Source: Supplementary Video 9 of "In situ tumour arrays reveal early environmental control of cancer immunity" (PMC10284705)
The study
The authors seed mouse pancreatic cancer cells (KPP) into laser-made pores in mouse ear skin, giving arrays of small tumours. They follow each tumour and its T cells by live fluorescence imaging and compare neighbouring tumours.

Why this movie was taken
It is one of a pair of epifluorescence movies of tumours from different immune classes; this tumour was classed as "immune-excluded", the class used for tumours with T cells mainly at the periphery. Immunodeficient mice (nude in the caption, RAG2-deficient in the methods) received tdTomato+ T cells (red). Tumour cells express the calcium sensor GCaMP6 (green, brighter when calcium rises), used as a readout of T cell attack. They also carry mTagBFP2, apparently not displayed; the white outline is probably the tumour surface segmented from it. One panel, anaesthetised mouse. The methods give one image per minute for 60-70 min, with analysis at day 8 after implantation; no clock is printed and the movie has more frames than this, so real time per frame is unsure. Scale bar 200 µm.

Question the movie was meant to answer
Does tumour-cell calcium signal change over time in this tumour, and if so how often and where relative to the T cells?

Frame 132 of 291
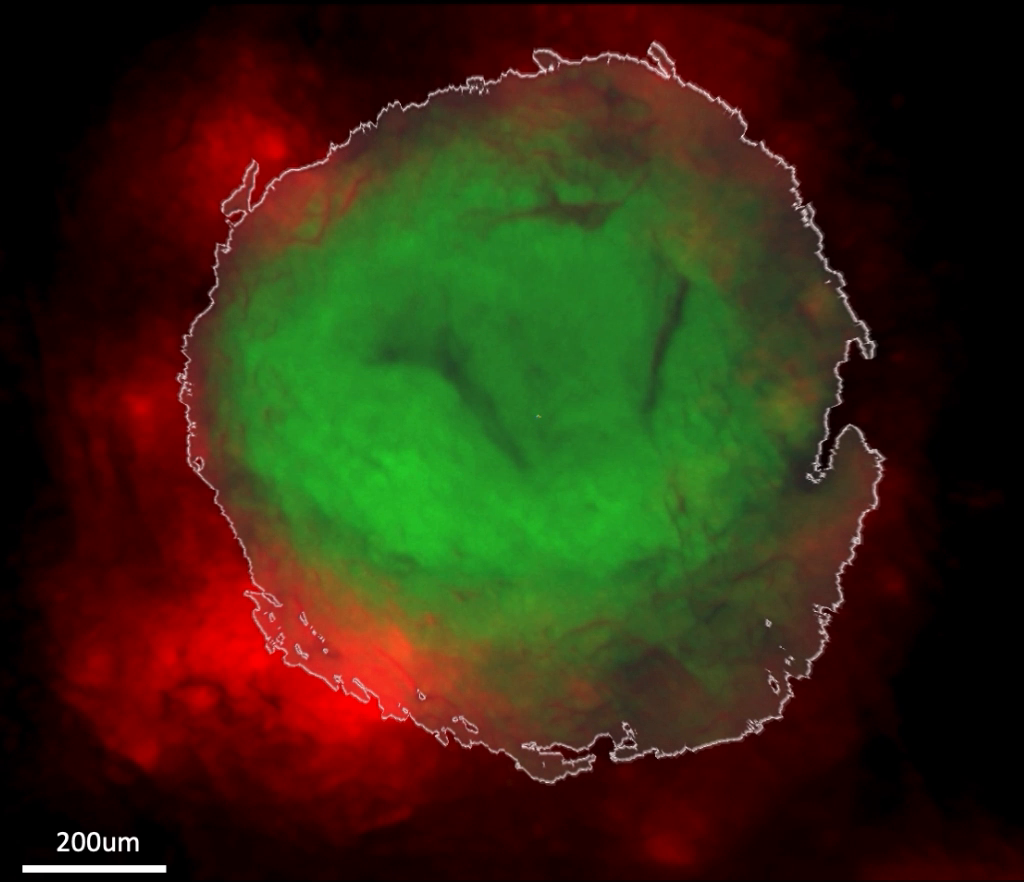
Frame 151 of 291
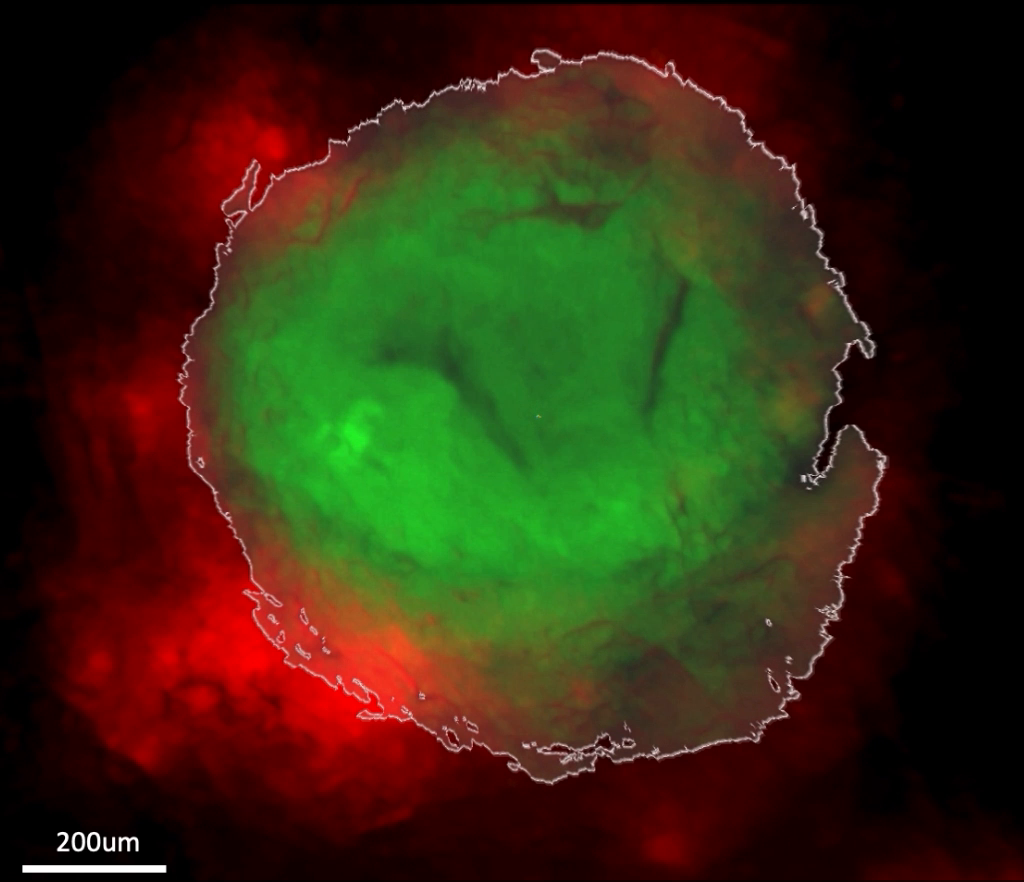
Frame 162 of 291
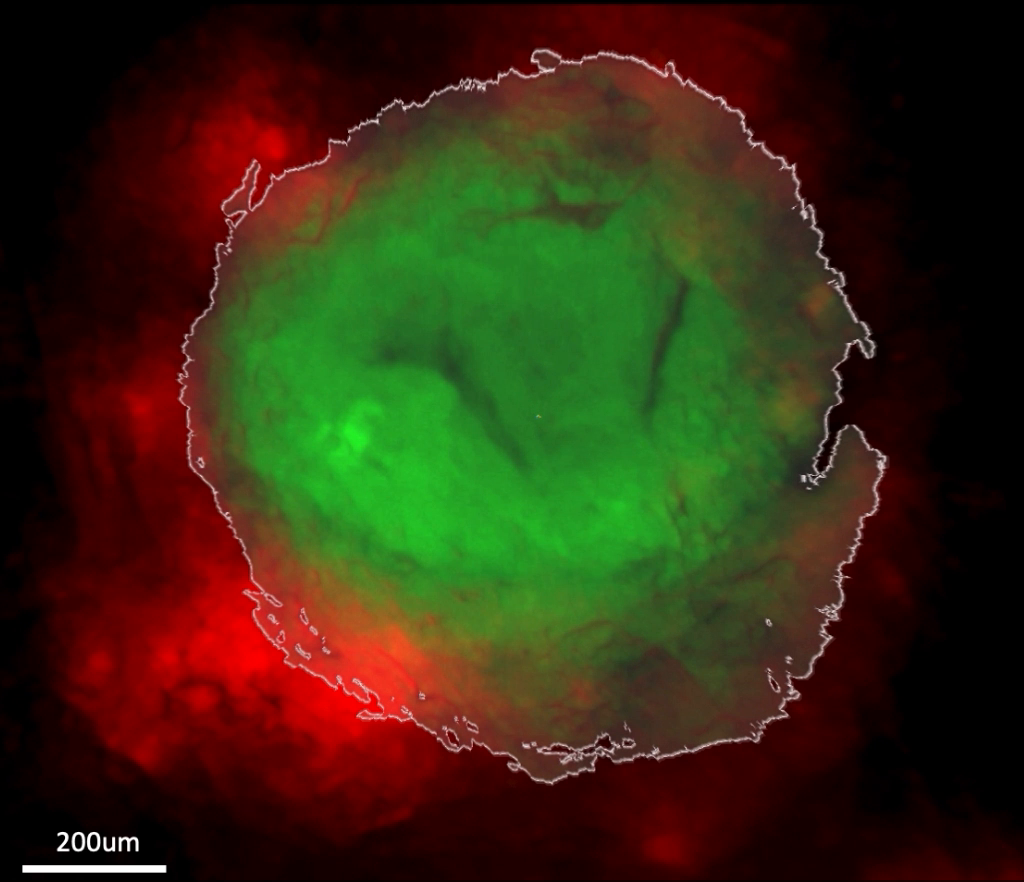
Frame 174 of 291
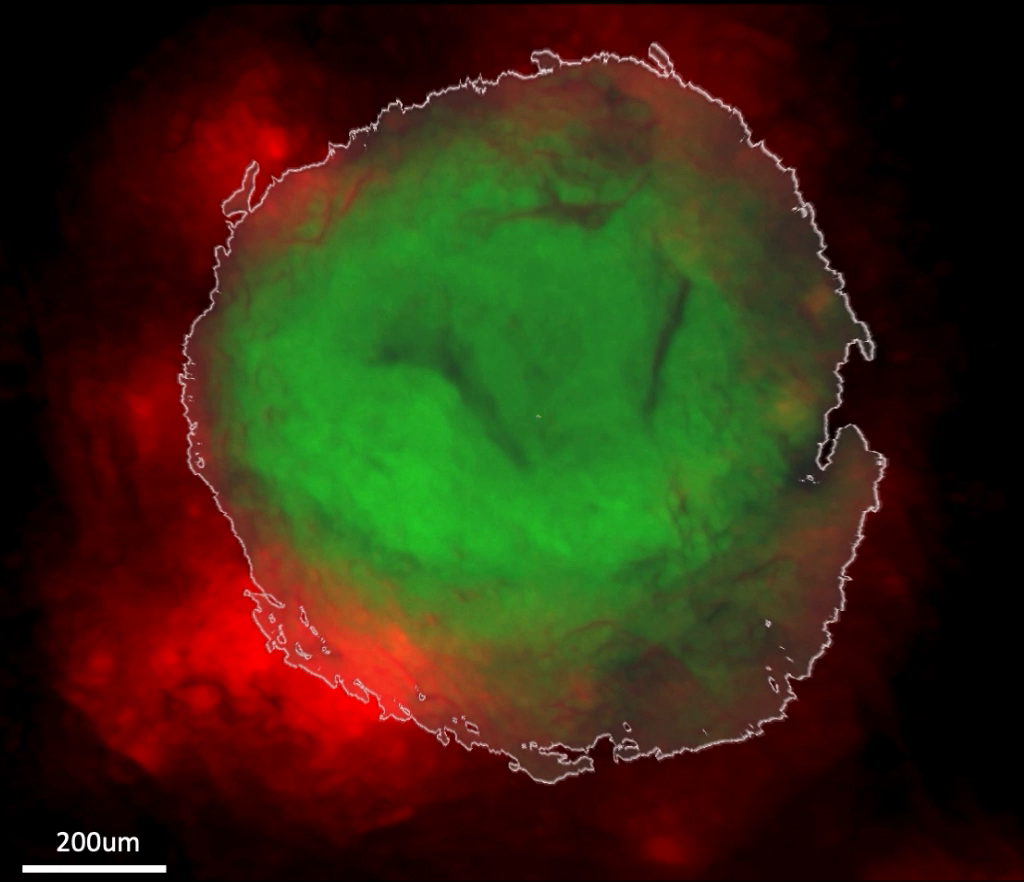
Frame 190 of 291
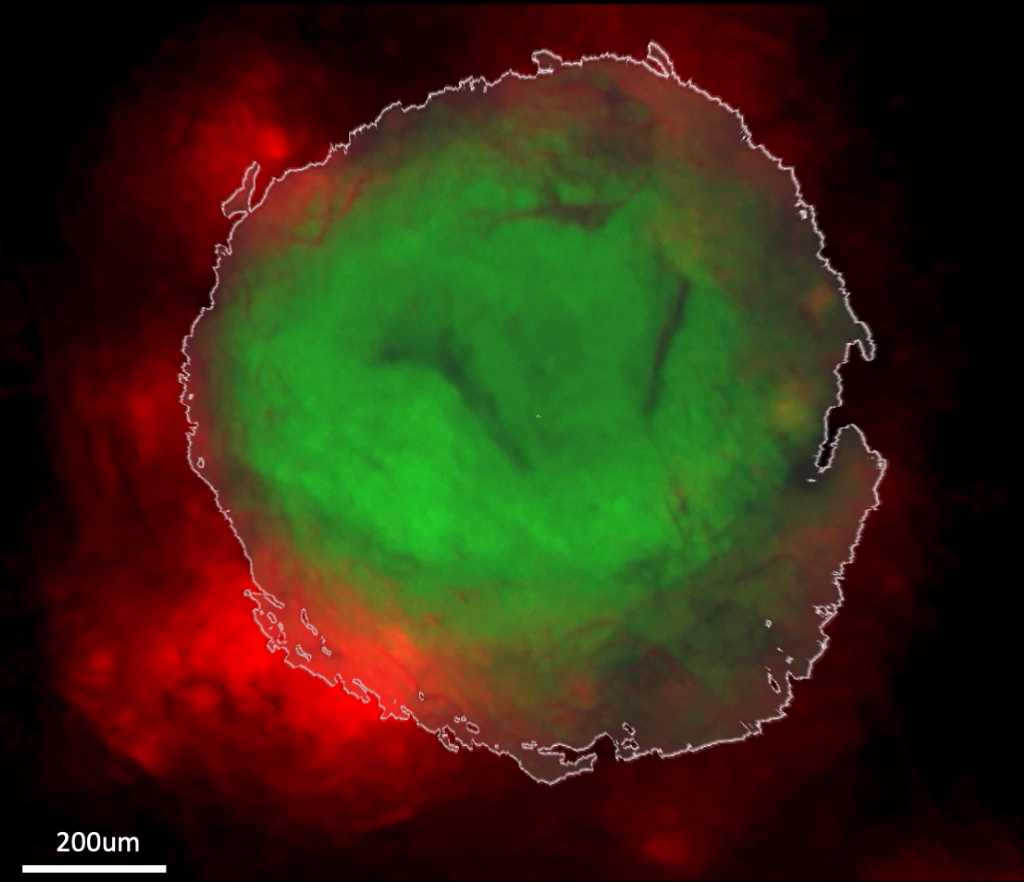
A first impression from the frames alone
A branched group of tumour cells lights up together as a crisp figure about 100 µm across. This is the strongest calcium event. Several bright bodies and a curved strand are already raised together in one camera image. The shape is nearly unchanged in the next image, with the strand fading first, and only a remnant is left after that. The outline is much crisper than the diffuse flare of frames 40-51, so these cells probably lie near the imaged surface. One perforin hit on one cell would not easily give a joined, branched figure of this size. Coupled cells, elongated tumour cells with processes, a thin-process network like the tumour microtubes known in glioma, or one shared trigger could. No T cell is resolvable there, and no dark gap follows. Whether the strand is a cell process, a chain of cells or signal along a fold is a guess.

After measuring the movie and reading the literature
A patch of tumour flashes calcium once
In one mouse tumour whose T cells sit mostly outside it, a patch about 110 micrometres long brightened once in its calcium signal for two camera images and then faded; it may be several neighbouring cells rising together, but cell borders could not be seen and the cause was not tested.

This rests on one event in one tumour, and the tests that would show several cells acting together (BFP ratio, cell outlines, fast imaging, coupling blockers, no-T-cell mice) cannot be run on this file.

The bright patch is real. The movie holds 41 distinct images, and the event occupies two: frames 151-162 and 163-165. In one step the core rises from 176 to 228 grey levels. At dF/F above 0.10 the patch covers 6,348 µm2, 113 by 75 µm, against a noise of 0.011; the next largest detection is 2,573 µm2. Motion, clipping and bleed-through do not explain it.

Its branched look is only partly secure. A left body about 44 µm from the core stays separate after division by the baseline, while the loop's hole is shallow. Fine texture follows the static image (r = 0.49, null maximum 0.35), so anatomy helps draw the figure. A control patch outside also rose 8 levels, and the image falls at the sharp end of the focus range. The claim that the strand fades first fails: all parts fall to 0.67-0.77.

The likeliest reading, about 55%, is that a few neighbouring tumour cells raised calcium within one sampling interval. Elongated bright cells seen in Video 7 could supply the strand. One long or deep cell blurred through uneven tissue is the main rival, about 27%. T-cell hits cannot be ruled out, since faint red would be hidden by the display. A patch about 130 µm away peaks one image later, but tissue nearby flared independently earlier, so spread is no more than a hint.

Other movies do not replicate it like for like: 0 of 4. By size alone, one of 122 detections in Video 8 is as large but diffuse, and Video 7 has joined patches up to 79 µm under bispecific antibody. The no-T-cell movie has nine small detections, the longest 28 µm.

The authors already plot the event as the hottest spot in Fig. 2g, without comment on shape or timing, and Extended Data Fig. 6m does not show it. Extended Data Fig. 3, named in the video captions, was not opened. The nearest paper opened describes single-cell perforin calcium events under visible CTLs; multi-cell waves in cancer-cell culture are known to me here only from an abstract. What remains is one unreplicated example, useful as a caution that a flash need not be one T-cell hit.

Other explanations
1. One elongated cell, or one deep bright source blurred and seen through uneven tissue: about 27%. For: texture match r = 0.49; half-maximum size only 79 x 46 µm; other flares in this movie spread over 16-79 µm, so blur can be broad (correction: my earlier "16-30 µm" left out the larger ones). Against: the left body remains separate after baseline division.
2. One or more T cells hitting cells there, as the paper reads flashes: about 13%. For: the paper reports more flashing with T cells. Against: no red change at the site. This is weak evidence: red there sits flat at about 34-37, probably the display floor and surface overlay, so dim or deep T cells would be hidden.
3. Motion, focus, bleed-through or video artefact: about 3%. Against: checks, and the authors' own projection shows it.
4. Glioma-like microtube network: about 2%. No thin process is resolved.
A slow wave to the second patch is possible, but this is one patch, one image of delay, and tissue nearby flared on its own in images 11-14.

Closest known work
Nearest paper opened: PMC8410835 (passages): GCaMP6s perforin events in melanoma cells under CTL contact, median 30 s, 90% followed by survival. Same sensor family and reversibility; it counts single cells with a visible CTL. PMC7681101 (passages): intravital calcium FRET in tumour cells under CTLs, prolonged influx > 30 s, per cell in the passages read. What is left as new against these: one transient patch about 110 µm across with separate parts and no visible T cell, in one tumour.
Abstract only, not opened: PMC2857883 (ATP-dependent calcium waves in A549 and PC3 cancer-cell monolayers), the nearest in kind; PMC5317010 (local multi-cell spikes in Drosophila epithelium); PMC10847113 (glioblastoma networks). Eight title-and-abstract searches found no such event in pancreatic tumours in vivo; that is a thin search.

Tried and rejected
Strand fading first: rejected. Frames 151 and 158 as separate images: rejected, same held image. Small changes about every 4 frames as hidden images: rejected, unstructured compression noise. Motion, red bleed-through, clipping: rejected. Focus: cannot create the event, but may affect its crispness. Dark gap: none clear. Recurrence at the site with similar size: not found, only rises of 3-7 levels in images 11-13. Crispness as proof of surface cells: not shown.

